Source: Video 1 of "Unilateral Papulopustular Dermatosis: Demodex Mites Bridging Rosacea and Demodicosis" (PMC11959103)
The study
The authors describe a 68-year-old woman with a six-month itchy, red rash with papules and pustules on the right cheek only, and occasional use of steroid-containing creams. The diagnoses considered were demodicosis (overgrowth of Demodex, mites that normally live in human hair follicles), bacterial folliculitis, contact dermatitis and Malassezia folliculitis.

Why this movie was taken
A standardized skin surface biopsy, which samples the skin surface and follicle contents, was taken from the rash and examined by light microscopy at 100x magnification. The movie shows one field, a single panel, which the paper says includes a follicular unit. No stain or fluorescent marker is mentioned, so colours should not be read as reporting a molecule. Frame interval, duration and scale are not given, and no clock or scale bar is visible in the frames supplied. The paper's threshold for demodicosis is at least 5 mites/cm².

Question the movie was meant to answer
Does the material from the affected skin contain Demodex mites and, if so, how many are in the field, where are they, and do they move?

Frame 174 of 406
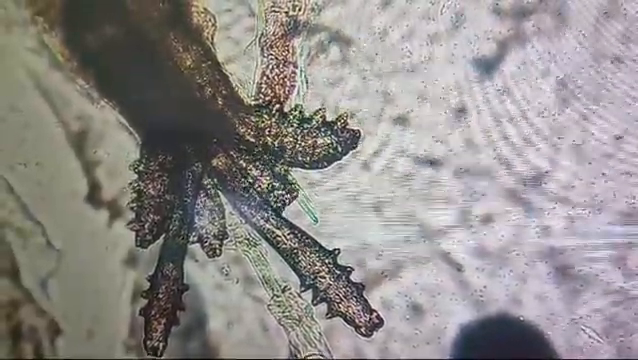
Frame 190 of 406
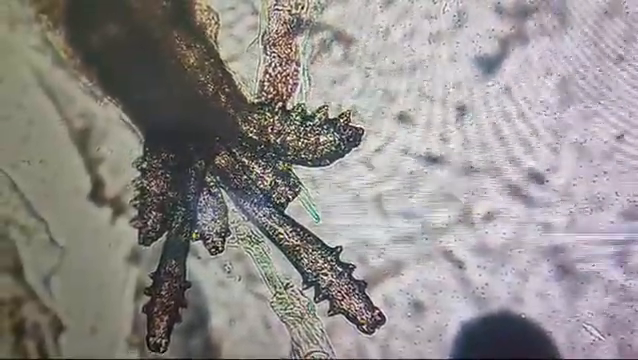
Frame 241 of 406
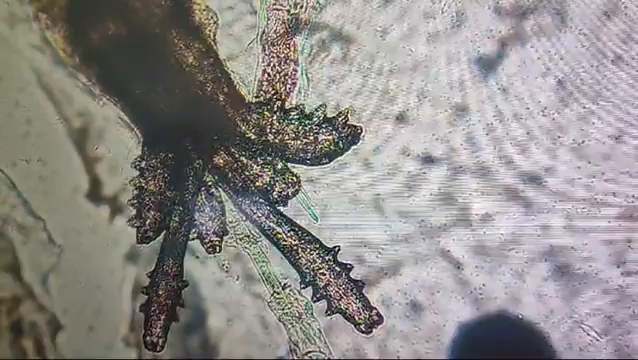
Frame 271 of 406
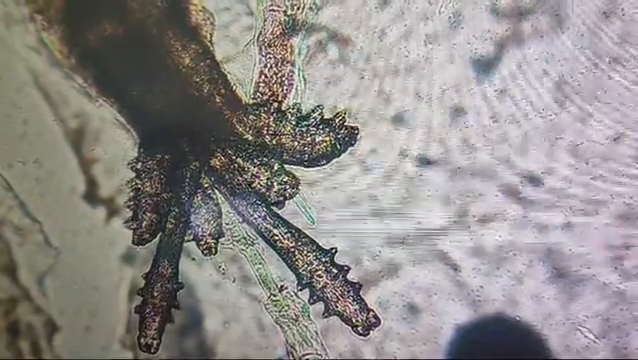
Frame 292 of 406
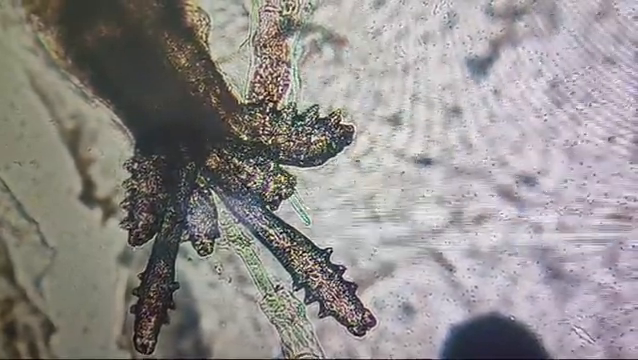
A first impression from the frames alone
One leg folds and re-extends while its neighbours hold still, possibly gripping the speckled column. My notes record this stub going down by about frame 210 and back out by about frame 246. The two legs in front and the column behind keep their outlines, so focus or drift is a poor explanation. In free walking I would expect several legs to take part. A single leg cycling against a solid surface looks more like testing or renewing a grip. Seen: the single-leg cycle. Inference: the grip. It is also the strongest sign of life in a movie where no mite crawls.

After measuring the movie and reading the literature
One mite leg tucks in and returns
In material from inflamed skin, one stubby leg of one follicle mite drew in once and came back out while the two legs in front of it stayed put, an ordinary sign of life with no evidence that it was gripping anything.

First, what could not be tested: there is no dead-mite control, frame clock or focus series, and only one movie. The claim rests on one event in one leg of one mite.

A Demodex mite lies on its side against a follicular plug with a row of leg stubs exposed. The first reader saw the third stub go down and return while its neighbours held still, and suggested it was gripping the speckled column. The movement is real; the grip is not supported.

After alignment on the mite's two front legs, the stub's top drops 6-7 pixels between about frames 181 and 230, while leg 2 stays within one pixel and leg 1 within two. Tip darkness falls from 0.352 to 0.088 and returns to 0.277, against noise near 0.01, with neighbouring sharpness almost unchanged. Alignment on the column, head or plug gives the same cycle, though recovery ranges from about 70% to complete. Scanning five mites through the movie, only this stub stands out: 39.1 against maxima of 7.8-14.7 in the other four. The overlapped short mite could not be judged.

Some measurements cut the other way. Frame 241 is a whole-frame texture reset, probably a keyframe, and much of the return arrives in steps at 236 and 242. The gradual descent and a return starting before 241 show the reset did not create the cycle, but return speed is unreliable. Leg 1 also shifts earlier, around frames 40-70, so this is not a mite with only one mobile leg.

For the grip, the tip overlaps a pale green strand beside the column, not clearly the column. The lower column sits about 0.40 pixel from its earlier position during the low phase, in a test that recovers an injected half-pixel shift as 0.49. But that is within ordinary variation (0.57), and its direction is away from the withdrawing leg. A light touch, or a hold on the untracked strand, remains possible.

Nor is it clearly the strongest sign of life: the adjacent short mite changes outline over a larger area and five mites shift against the plug, although passive flow may contribute.

The source paper, read in full, counts at least six mites and never describes movement; none of its three figures shows the specimen. The nearest paper opened already treats movement of claws alone, or of one pair of legs, as a low-motility state, and another cites grades of 'moving one limb'. What is left as new is only a measured trace of one event.

The best reading, inferred, is ordinary spontaneous leg movement in a living, partly trapped mite. Fold or swing in depth cannot be told apart.

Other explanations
(1) Gripping, testing or renewing hold on the speckled column: about 5%. For: the tip lies beside the column, over an adjoining strand. Not fully clean: averaged over frames, the lower column relative to its upper part is displaced about 0.40 px in the low phase against before (0.31 up, 0.26 left) and about 0.17 px against after. The test is sensitive: injected shifts of 0.5 and 1 px were recovered as 0.49 and 0.98. But 0.40 px is within the movie's variation (95% of 20-frame changes reach 0.57 px), and its direction, up and left, is away from the withdrawing leg, the opposite of a pull. The head and front legs relative to the column change by 0.05-0.60 px per segment between 181 and 260, the largest at 181-190 (0.47 and 0.60), inside the 95% levels of 1.15 and 1.54 px. A pull of 0.5 px or more on the column is therefore unlikely; a light touch, or a hold on the green strand (not tracked), is not excluded.
(2) Compression artefact as the whole cycle: about 4%. For: steps at 236 and 242, reset at 241. Against: descent over about 25 frames; return begins before the reset.
(3) Focus or drift: about 2%. Against: neighbour position and sharpness, four registrations.
(4) Passive displacement by body roll or by the adjacent mite: about 4%. For: slow relative drift; the short mite's tip also scores 27.2 in this window and changes outline. Against: legs 1-2 do not follow.

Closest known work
Nearest: PMC8166727 (opened by search words). It grades D. folliculorum viability by movement of legs, gnathosoma or claws only, and mentions mites moving only the gnathosoma or one pair of legs. Same: limited limb movement as a sign of life in a mite that stays in place. Differs: no trace of a single-leg cycle in the passages read. What is left as new: only a measured trace of one event.
PMC11975156 (opened by search words): cites earlier vitality grades 'moving one limb, moving two limbs' and uses movement as the endpoint; its Video S1 was not seen. Same: single-limb movement is an established category. Differs: no kinematics.
PMC9218549 (opened by search words): three-segment, 15 µm legs, one muscle cell per segment, walking 12 mm/h (cited from Norn 1970). A possible mechanism; no single-leg cycle in the passages read.
PMC4458324 (opened in full): smartphone video of Demodex motility; movement not analysed.
PMC12028426 (opened by search words): claws said to scrape follicle walls; no leg recording in the passage returned.
PMC12191991 (opened by search words): no match for leg, claw or grip.

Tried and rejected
Duplicate frames: none. Focus and drift: rejected by neighbour-referenced and three other registrations and by local sharpness. Codec as full cause: rejected for the descent and the start of the return, not for the return's steps. Traction on the column: no pull found with a test that recovers a 0.5 px injected shift; a 0.40 px displacement in the wrong direction, within background variation, is reported. 'Strongest sign of life': not upheld but not strictly ranked. The adjacent short mite's tip has larger temporal variation (peak SD 41.0 vs 29.8; 259 vs 22 px above SD 25; unequal boxes and overlapping bodies contribute), and five mites shift about 10-17 px net relative to the plug, though the column also shifts 6.7 px, so passive flow or plug deformation is not excluded. As an isolated out-and-back event, this leg is the clearest of the five mites scanned. An edge trace of the short mite jumped between edges and was discarded. The late fall of leg-3 darkness (0.160, frames 380-403) is not counted as a second fold: the stub is still visible and registration had drifted. A weak simultaneous change (14.7) at the pale mite's margin, beside an overlapping mite, was not counted.

